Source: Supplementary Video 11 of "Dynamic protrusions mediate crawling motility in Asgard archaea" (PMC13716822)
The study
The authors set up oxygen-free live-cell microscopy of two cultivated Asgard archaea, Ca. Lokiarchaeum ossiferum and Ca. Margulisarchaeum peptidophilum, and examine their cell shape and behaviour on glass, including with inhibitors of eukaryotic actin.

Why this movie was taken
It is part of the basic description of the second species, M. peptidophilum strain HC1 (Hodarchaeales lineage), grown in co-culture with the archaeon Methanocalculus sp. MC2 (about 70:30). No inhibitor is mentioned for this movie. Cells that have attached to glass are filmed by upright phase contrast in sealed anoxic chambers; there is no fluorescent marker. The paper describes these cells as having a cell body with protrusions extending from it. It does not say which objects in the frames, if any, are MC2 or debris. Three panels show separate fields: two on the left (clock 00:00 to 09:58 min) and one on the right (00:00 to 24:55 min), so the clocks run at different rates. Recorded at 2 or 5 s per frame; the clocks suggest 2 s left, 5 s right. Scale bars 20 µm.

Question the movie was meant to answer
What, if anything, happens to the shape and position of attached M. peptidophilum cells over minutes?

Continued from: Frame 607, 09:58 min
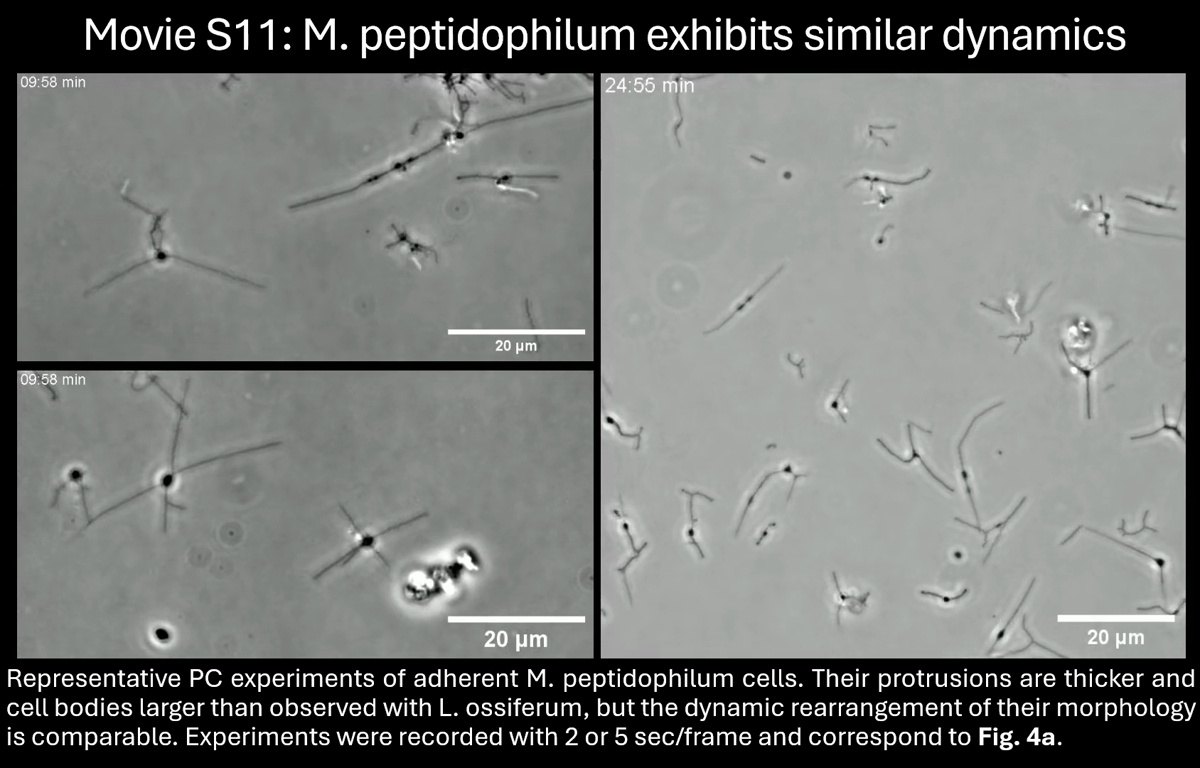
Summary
Attached *M. peptidophilum* cells work as mobile bodies on a network of arms that they extend, withdraw, branch, bend and lift from the glass. In the right field, a swelling crossed a fork within the first 80 s at roughly 0.2 µm/s, so contents move through arms. The vertical cell grew an arm at about 0.1 µm/s (near 8:30–11:25), then moved its contents in by 12:55; other cells reversed that order or advanced body and tip together.

In the upper left field, the long thread's free tip withdrew about 16 µm by 06:05, then held, while its swellings merged, separated and ran both ways. In the lower left field, one cell folded between 06:42 and 06:48 and re-spread into a cross by 09:58. The radiating cell's body held within about 1 µm until 05:10, crept about 4.5 µm by 08:32 and then stopped, while a nearby round object shifted only about 1 µm. Actin turnover, adhesion and membrane tension are plausible drivers; none was tested here. The companion swinholide A movie of this species fits a role for actin: in the fields shown, cell footprints six minutes apart overlap by about a tenth in solvent alone but by about half at 500 ng/ml.

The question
The movie answers this clearly: attached cells change both shape and position within minutes. The left frames at 00:00, 02:22, 05:10, 07:26 and 09:58 show the long thread shortening, a cell near it crossing over 10 µm, and the radiating cell rearranging its arms while creeping slowly. The right field shows larger rearrangements between 00:00 and 24:55. Opposite movements by neighbours and nearly stationary round objects argue against flow or stage drift. The answer is partial on how common this is, because only three representative fields are shown, and cells that lift off or leave cannot all be followed. The mechanism and function remain unanswered.

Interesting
Swellings merge and split along one thread (upper left, about 00:50, 03:30 and 06:20). They may be mobile packets of cytoplasm, possibly carrying DNA, within one cell; in the companion DNA movie of *L. ossiferum*, stain fills the bodies and stretches with a stick-shaped cell. I am fairly sure of the movement, but not of the shared envelope; DNA and membrane dyes with cryo-tomography could test it.

Some thin threads without visible bodies keep their place in the right field, changing only slightly at their ends. One lies beside the many-armed cell from the start, stays when that cell leaves, and is the segment a growing arm touched at 18:25 and then passed. They could be shed arms that need a body's supply to remodel, or separate thin cells. My confidence is low; laser-cutting arms and labelling membrane and DNA would help.

Arms bend, straighten, fold and peel off within seconds (upper left, 01:52–01:56 and 05:42–06:22; lower left, 06:42–06:48). This suggests an elastic scaffold whose shape depends on adhesion. I am confident of the flexing, less so of the cause; optical-trap bending, altered surface coatings and actin inhibitors could separate stiffness, adhesion and active force.

